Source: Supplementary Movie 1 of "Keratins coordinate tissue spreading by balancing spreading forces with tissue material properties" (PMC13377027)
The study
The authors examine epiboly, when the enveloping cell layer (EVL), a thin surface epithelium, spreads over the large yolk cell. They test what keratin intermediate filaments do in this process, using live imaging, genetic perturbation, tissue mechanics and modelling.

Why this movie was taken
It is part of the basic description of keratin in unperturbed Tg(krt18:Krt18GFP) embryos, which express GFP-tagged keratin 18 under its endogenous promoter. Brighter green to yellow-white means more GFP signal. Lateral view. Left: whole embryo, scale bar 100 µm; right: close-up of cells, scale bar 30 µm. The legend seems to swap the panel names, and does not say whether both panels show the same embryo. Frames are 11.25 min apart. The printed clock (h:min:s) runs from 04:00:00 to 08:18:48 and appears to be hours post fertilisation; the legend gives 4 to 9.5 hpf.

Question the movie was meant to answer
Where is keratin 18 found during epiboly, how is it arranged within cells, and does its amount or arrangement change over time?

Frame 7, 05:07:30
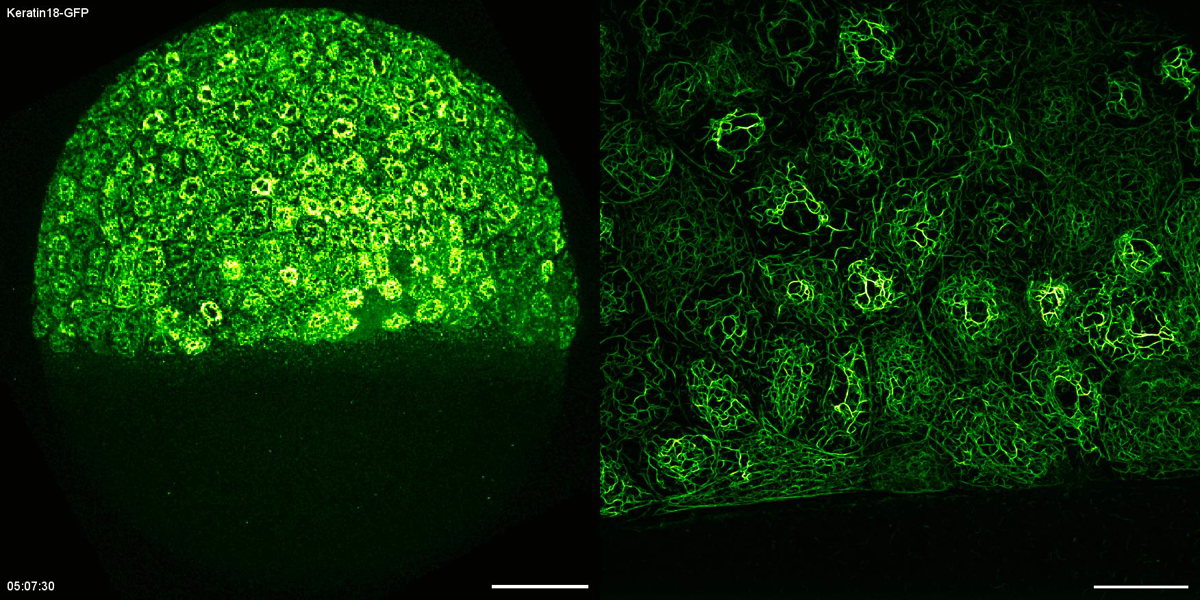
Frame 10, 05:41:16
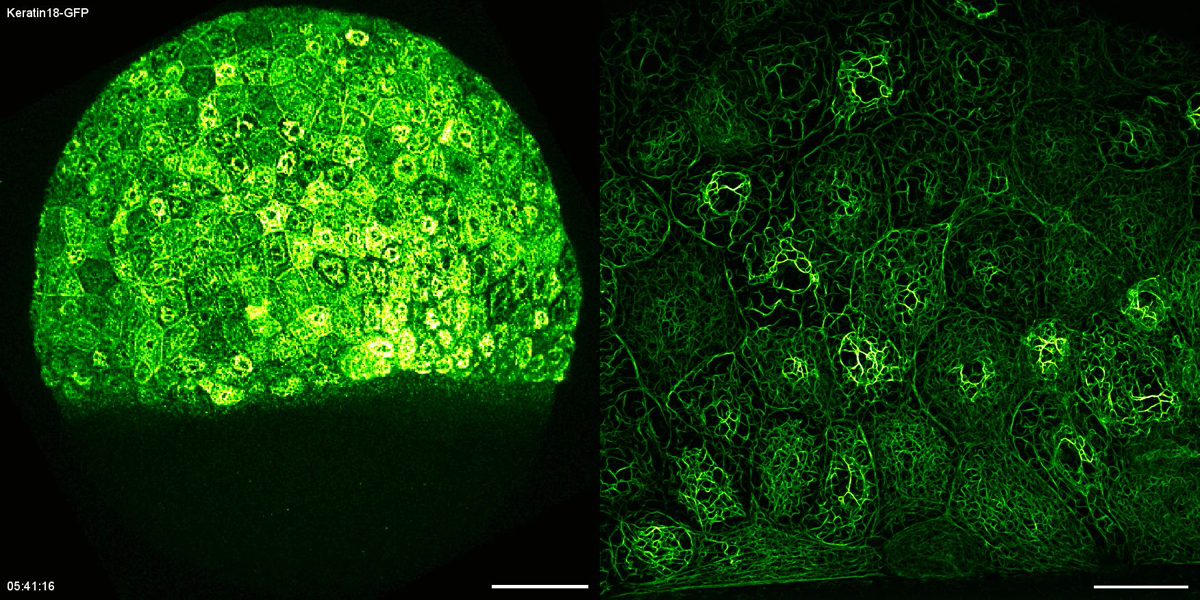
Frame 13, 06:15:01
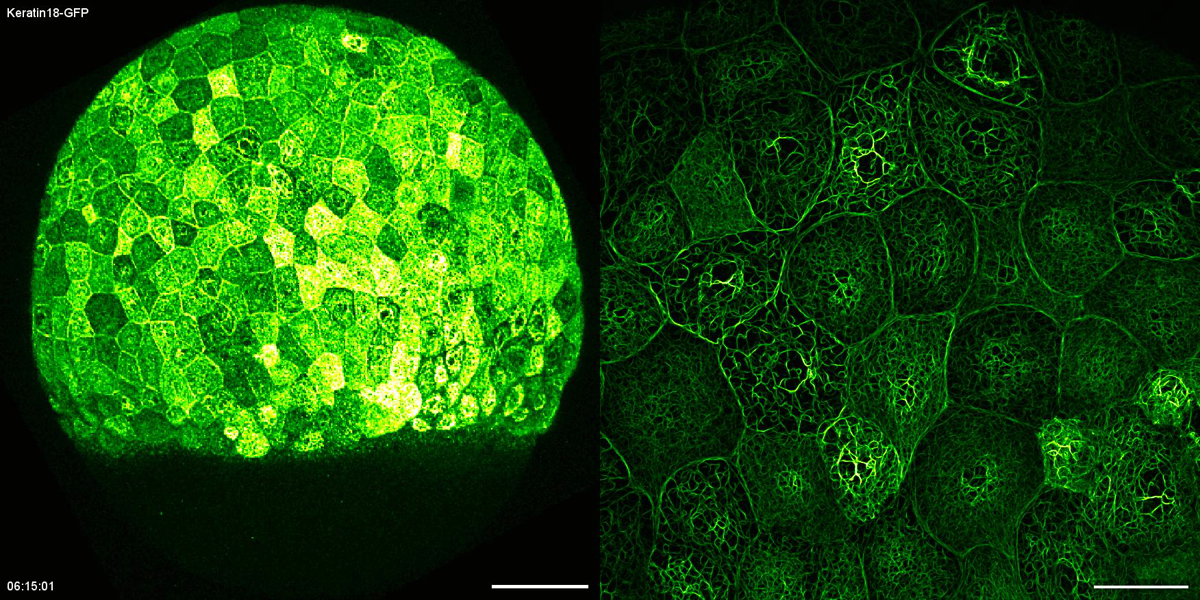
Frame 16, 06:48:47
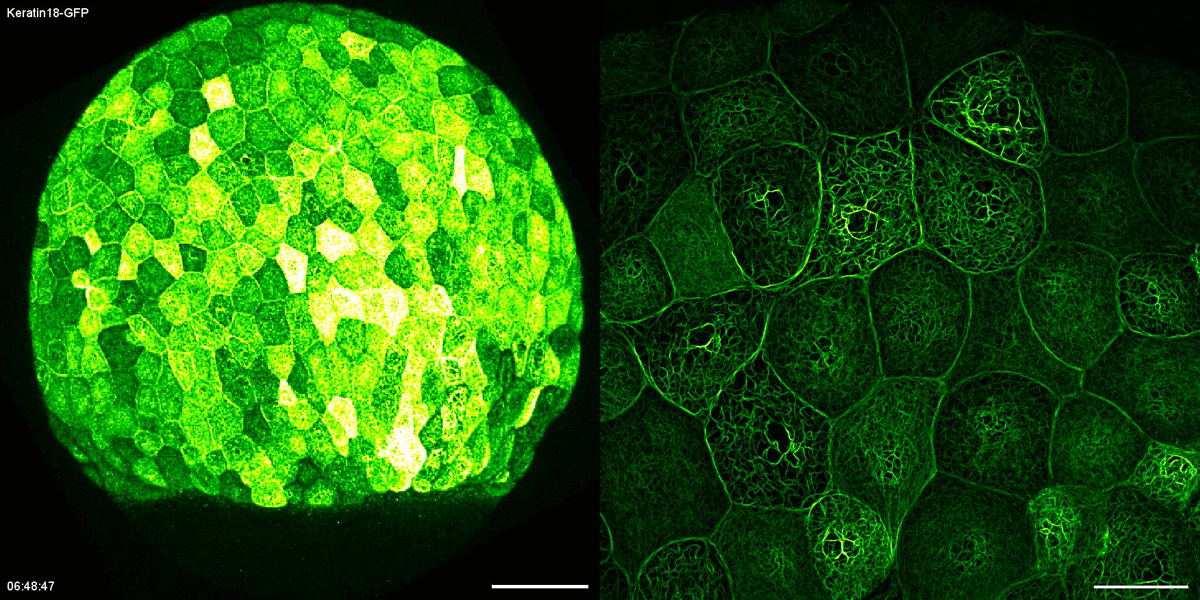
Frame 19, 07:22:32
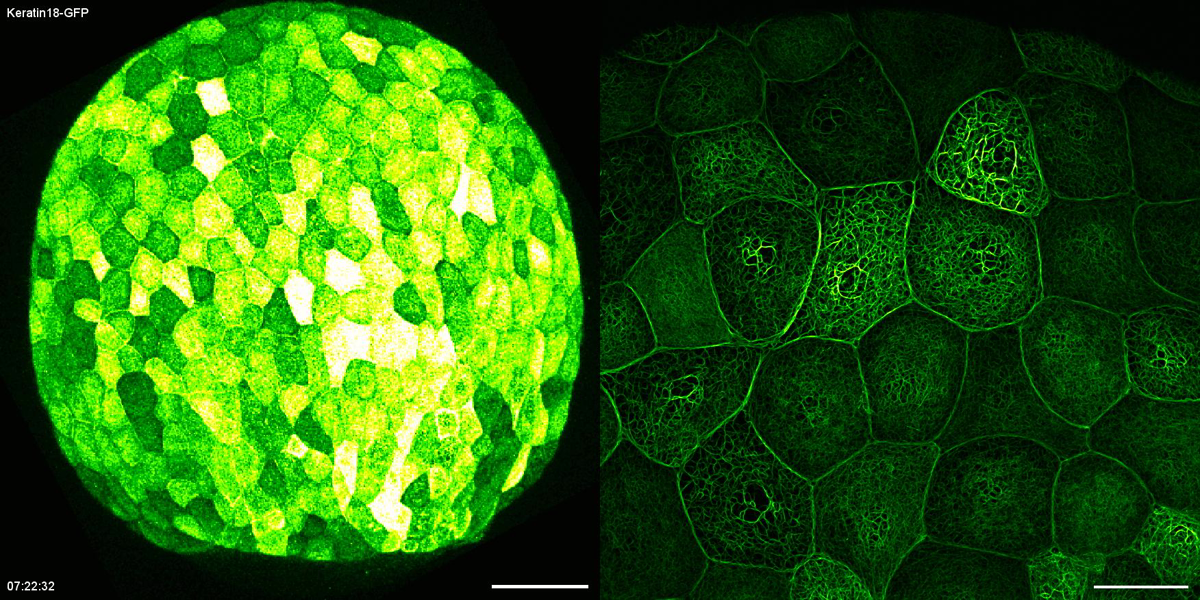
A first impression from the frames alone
A sector of the margin keeps small, ring-type cells for much longer and abuts a fairly sharp boundary with large polygonal cells. Seen: between about 05:18 and 06:48, cells in this sector stay compact with separate thick rings and dark gaps, while cells at the same latitude next to them already have rims and filled meshes. A column of very bright cells lies at the boundary. The notes record the delay but not its sector-like, bounded form. Established: the zebrafish margin is patterned dorsoventrally, and dorsal surface-associated cells have special fates. Inference: the sector could mark a regional identity, slower flattening, or a clone. Embryo orientation is unknown.

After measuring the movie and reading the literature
One embryo sector builds its keratin net late
In one zebrafish embryo, cells in a patch at the right edge of the spreading surface layer formed visible keratin filaments later than cells elsewhere along the visible edge; why they did so, and whether it happens in other embryos, is unknown.

The enveloping layer (EVL) of the zebrafish builds a keratin network as it spreads over the yolk. In this embryo the right-hand margin is out of step. At 05:41-06:15 it holds compact cells with separate thick keratin rings and dark gaps, while cells elsewhere on the margin mostly have rims and filled meshes. After unwrapping onto a sphere to remove foreshortening, the difference remains.

What is missing comes first. No independent embryo repeats it: 0 of 3 controls show the same sector, one being inconclusive. The control-MO embryo in Movie 6 is the same recording, matching in 24 of 24 frames. There is no axis, nuclear or membrane marker, so cause, lineage and division cannot be tested.

The best-supported part is a delay in filament formation. All 4 windows at +25 to +65 degrees reach the contrast threshold at frames 5-9; all 9 other windows reach it at frames 1-3, a lag of 22-90 min. The dark-gap stage peaks at frames 9-12 in 4 of 4 sector windows and at frames 4-9 in 9 of 9 others. Against a clean boundary in time, 3 of those 9, all central, also fill late (frame 15 or later). Dim signal at the limb could exaggerate the onset lag.

The first reader's wording needs a change. Sector cells do not stay small. At 04:00 three margin cells there are 7-11 degrees wide, with 1 clearly filament-poor; at 05:41 three rings in nearly the same stretch are 4-5 degrees wide. Late division would explain this, but I have only 2 candidate events, one in a cell that already had filaments, and automatic counts do not show consistently more cells in the sector. The division idea is a guess at 0.4.

Rivals remain open: a clone, a dorsoventral difference, or lower local tension. Dorsal forerunner cells fit poorly, because they shrink and leave the surface, whereas these mostly enlarge and stay.

The paper's Fig. 1B prints this embryo, and the sector can be seen at 4 and 6 hpf without comment. The nearest known result is its own induced CAMypt clone, a bounded keratin-poor patch that persists to 8.5 hpf (Supplementary Fig. 2G). What is left as new is a natural, transient delay, in one embryo. Figures 1-4 and Supplementary Figs 1-2 were viewed; the text denies clear EVL regionalization, in another context. Six searches found no match. Full-circumference keratin, nuclear and membrane imaging with a dorsal marker in several embryos would decide it.

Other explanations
Overlapping, so they do not sum to 1. 
1) Foreshortening, blur or dim limb as the whole explanation: 0.1. Effect survives unwrapping and the mirror side does not match; at +25..45 projection shrinks width only by about 9-29%. Limb blur could lower CV at +55..65.
2) Broad dorsoventral timing difference: 0.2; orientation unknown. Dorsal forerunner cells specifically: 0.05, since they shrink and leave the surface whereas most cells here enlarge and stay.
3) A clone or shared cell history (including uneven transgene expression): 0.3; lineage untraced.
4) Lower local tension: 0.25. Supplementary Fig. 2G,H shows that a CAMypt clone has little keratin to 8.5 hpf. Here the deficit exists at 04:00 and recovers. The margin was about 4 deg higher on the right at f10, but tilt is not excluded.
5) Handling or injection effect: 0.1. The same recording is described as unperturbed (Movie 1) and as control MO (Movie 6).

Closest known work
Nearest: PMC13377027 (opened), Supplementary Fig. 2G,H: a clone with reduced contractility has a bounded patch of low keratin. Same: a bounded keratin-poor EVL patch beside normal cells. Different: induced, persistent to 8.5 hpf; here untreated or control, and it catches up. Left as new: a natural, transient, regional delay, in 1 embryo. 
PMC13139408 (opened by keyword): treats EVL cycles as asynchronous, with large and small cells and division ending at about 55% epiboly; no keratin or sector. PMC8460252 (opened by keyword): dorsal marginal EVL cells constrict and delaminate as forerunner cells; different outcome and no keratin. PMC8034978 (opened by keyword): EVL division subsides late in epiboly; abnormal size heterogeneity in rab25 mutants, not a natural sector. Six searches found no other match.

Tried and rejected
Movie 6 control as a replicate: same recording. Blob count for cell density: no consistent difference, not discriminating. Reliable mirror-side margin count at f10: not possible from the image. Earlier lag estimate of 35-80 min from one mirror pair: replaced by the window-wise onset count. Silhouette bulge as a sign of the shield: margin steps inward on both sides. Some margin-latitude values in a check (f1 at 22..35, late frames) are detection errors and unused.

